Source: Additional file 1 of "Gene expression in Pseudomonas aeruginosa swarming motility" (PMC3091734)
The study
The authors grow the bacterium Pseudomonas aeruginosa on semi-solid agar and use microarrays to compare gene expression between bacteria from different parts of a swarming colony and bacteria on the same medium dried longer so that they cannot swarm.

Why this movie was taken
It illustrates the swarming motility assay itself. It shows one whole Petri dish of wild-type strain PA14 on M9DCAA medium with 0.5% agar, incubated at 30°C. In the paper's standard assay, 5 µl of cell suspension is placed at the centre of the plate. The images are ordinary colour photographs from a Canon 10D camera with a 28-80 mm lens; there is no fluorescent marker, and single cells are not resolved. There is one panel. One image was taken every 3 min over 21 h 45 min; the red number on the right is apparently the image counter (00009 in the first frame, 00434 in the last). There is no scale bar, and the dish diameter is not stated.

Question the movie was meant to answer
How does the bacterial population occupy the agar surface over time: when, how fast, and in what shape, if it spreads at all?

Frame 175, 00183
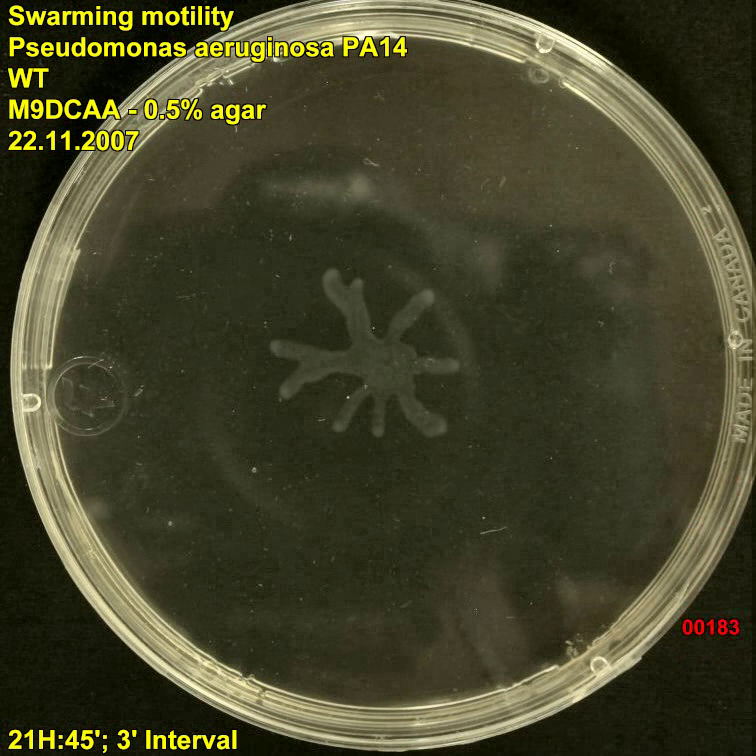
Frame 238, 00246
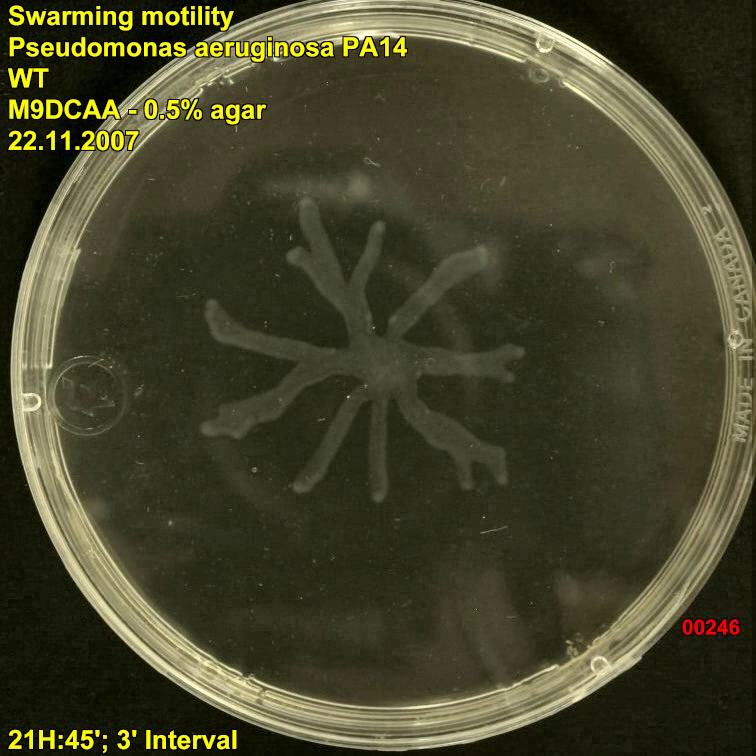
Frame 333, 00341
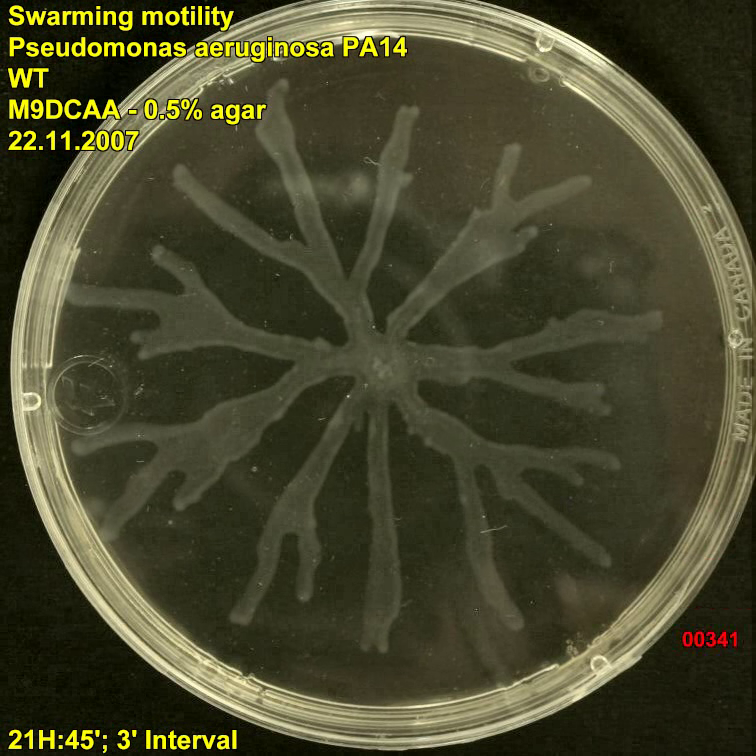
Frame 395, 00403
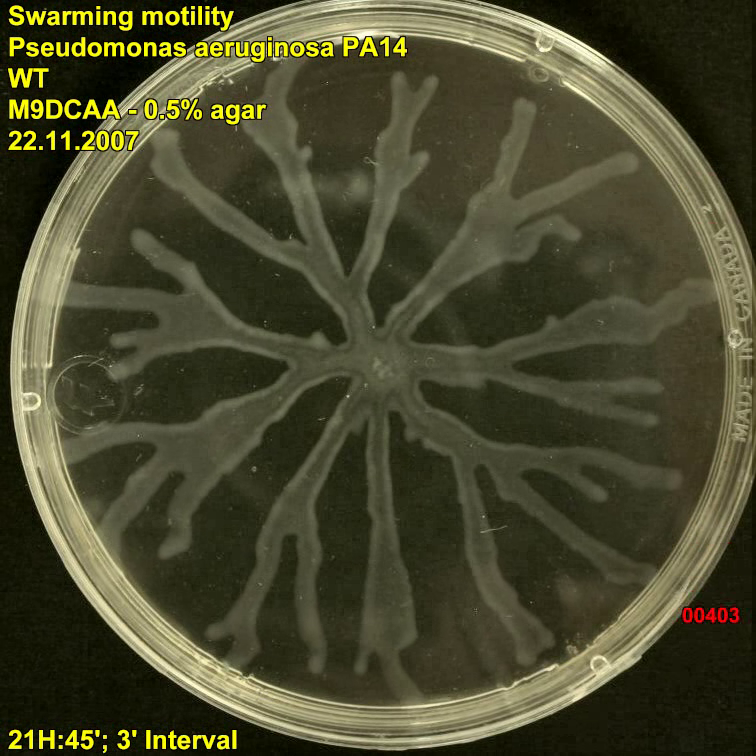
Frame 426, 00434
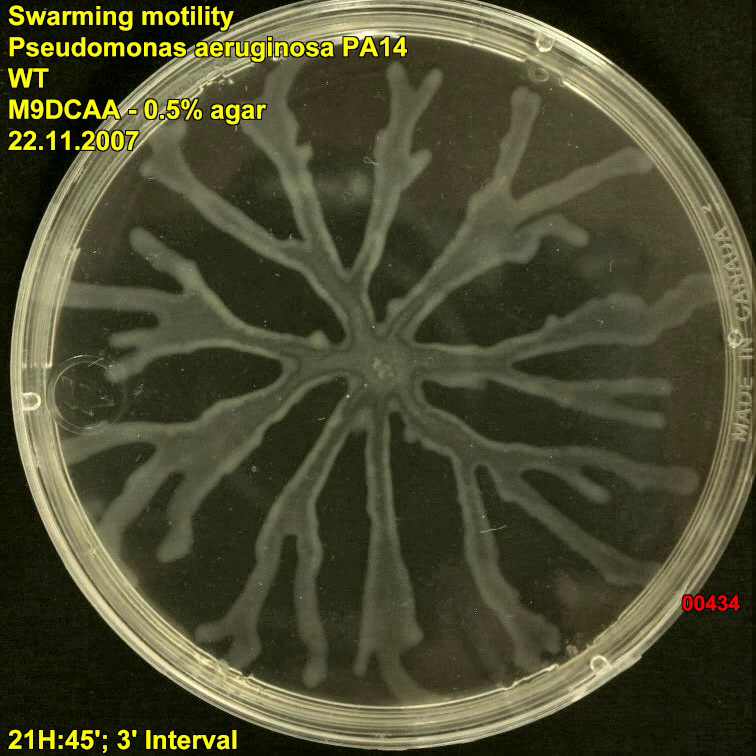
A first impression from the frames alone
Tip slowing coincides with thickening of the shaft margins, suggesting a plate-wide switch from travel to growth in place. Seen: tips near the wall and short of it slow from about frame 345. Dense margins become conspicuous on shafts of different ages over the same period (frames 341-377) and keep brightening to the end. Inference: one global change may drive both, such as loss of surface water, nutrient decline or a shift toward a sessile state. Drying would be enough, since it would stop the film and concentrate cells at its edge. The notes describe the two changes separately; their shared timing is the new point.

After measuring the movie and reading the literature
Swarm tips slow while arm edges brighten outward
On this one plate all 17 measured tips of a branching bacterial swarm that were not limited by the wall slowed over the same hour or two, while the arm edges began to brighten around the same time, earlier in the old inner arms and later in the young outer ones, for a reason the movie cannot show.

First, what cannot be tested: this is one plate without a replicate, and nothing in it measures nutrient, water or biomass. The cause of the changes below is therefore inferred.

A swarm of Pseudomonas aeruginosa spreads over soft agar in branching arms. The first reader saw tips slow from about frame 345 while arm edges thickened, and suggested one plate-wide switch from travel to growth in place. Both changes are real; one shared switch is only partly supported.

The tips do slow together. All 17 measured tips not limited by the wall advanced less in frames 345-365 than in 325-345, and the median break is frame 356. Tips with 80-110 px still free halve their speed as much as those near the wall. It is a decay, spread between tips: the point where speed drops for good below 75% runs from frame 324 to 400.

The margins are graded. Shafts colonised at about frame 160, 200, 240 and 280 begin to brighten faster at frames 309, 339, 357 and 384. The slope, 0.41, lies between the 0 of one plate clock and the 1 of a fixed age, as it does in 13 of 13 sectors for shafts colonised by frame 270 (bins centred up to 260); synthetic data separate the two cases. Over all arrivals it is 13 of 16 sectors, two being negative.

Which comes first is less secure. In the oldest shafts 17 of 19 bins break before frame 350, and 4 of 5 comparisons put them ahead of the tips. In the next group the sign depends on the definition, and outer shafts mostly follow the tips, although 8 of 32 bins do not. Margin-to-middle contrast grades more weakly and changes at frames 328-372, near the tip decay, which favours the first reader. Per arm, the two timings are not significantly linked.

The budget supports a change of mode: until frame 341 the swarm covers ground at nearly constant brightness per area; then new-ground gain falls from 300k to 94k per hour while in-place gain rises from 94k to 509k. The middle brightens too, so the rim is not simply cells drawn outward.

Depletion with edge growth fits best: margins beside very narrow gaps gain less in 4 of 4 rings. Yet gain falls again beside the widest gaps in 3 of 4, and differs between plate sides. Drying remains open, especially for the tips. Figures 1-3 of the source show no kinetics, but Figure 3 already labels a depleted centre. The nearest paper, PMC8821651, shows constant-speed tendrils with rising biomass; what is left as new is the graded late brightening of margins against joint tip slowing.

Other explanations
1) One plate-wide switch near frame 345 (first reader). For: tips slow together in 17 of 17, the budget bends near 341, and contrast breaks at arrivals 180-260 fall at 352-372. Against: margin brightness onset is graded with slope above 0 in 13 of 13 sectors, and oldest shafts break before 350 in 17 of 19 bins. A looser form, a global change acting on shafts of different readiness, is not excluded. Strict form about 0.12, looser form about 0.2.
2) Fixed local clock. Against: slope below 1 in 13 of 13 sectors for arrival <=260. About 0.08.
3) Drying. Could slow tips together; swarming on this medium depends on drying. Against as sole cause: middles brighten too, and timing follows local age more than radius (21.7 against -4.8). No humidity data. About 0.2, higher for the tips alone.
4) Wall or meniscus. Explains tips such as u and x; does not explain slowing at 80-110 px gap (10 tips entering then 6). About 0.05.
5) Crowding by neighbouring arms; j, n and e lie between arms; not separated. About 0.1 as contributor.
6) Imaging artefact: rim, drift, colour and saturation checks speak against it. The east side has reflections, which may affect the size of the margin gain there.

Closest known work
Nearest: PMC8821651 (opened), fluorescent time-lapse of PA14 tendrils: mean constant velocity 3.56 mm/h while biomass rises, tip growth, mid-tendril seeded by cells left behind. Left as new against it: late joint slowing, lateral margins, and their graded onset. PMC8073002 (opened by keyword): branching model with nutrient use at front and edges once covered ground is depleted; it anticipates margin growth, and no margin timing against tip speed appears in the passages read. PMC6491038 (opened by keyword): theory of nutrient-rich swarms and nutrient-limited films with a rim. PMC10540860 and PMC10327653 (opened by keyword): mechanics and imaging of P. aeruginosa swarms; no match in passages read. PMC9200279 (opening only, a check, not opened): swarm-to-biofilm transition in Bacillus. Proteus swarming and consolidation is mentioned in the source introduction.

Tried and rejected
Withdrawn from my first version: that margins begin before the tips slow in general. It holds securely only for the oldest shafts and depends on the onset definition elsewhere. Strict common change point: against, by graded margin brightness, though contrast grades less. Fixed-age clock: against. Wall contact as general cause: against. Transfer from middle to rim: not supported. Per-arm coupling: not significant. First tip speeds had false jumps near frame 250 for arms m-r and truncated ends; threshold 14 in a check is unusable; traces a and k in a check failed. Late arrival bins have a search floor that raises the slope, so arrival <=260 is reported separately. A check was a script that stopped on a syntax error.

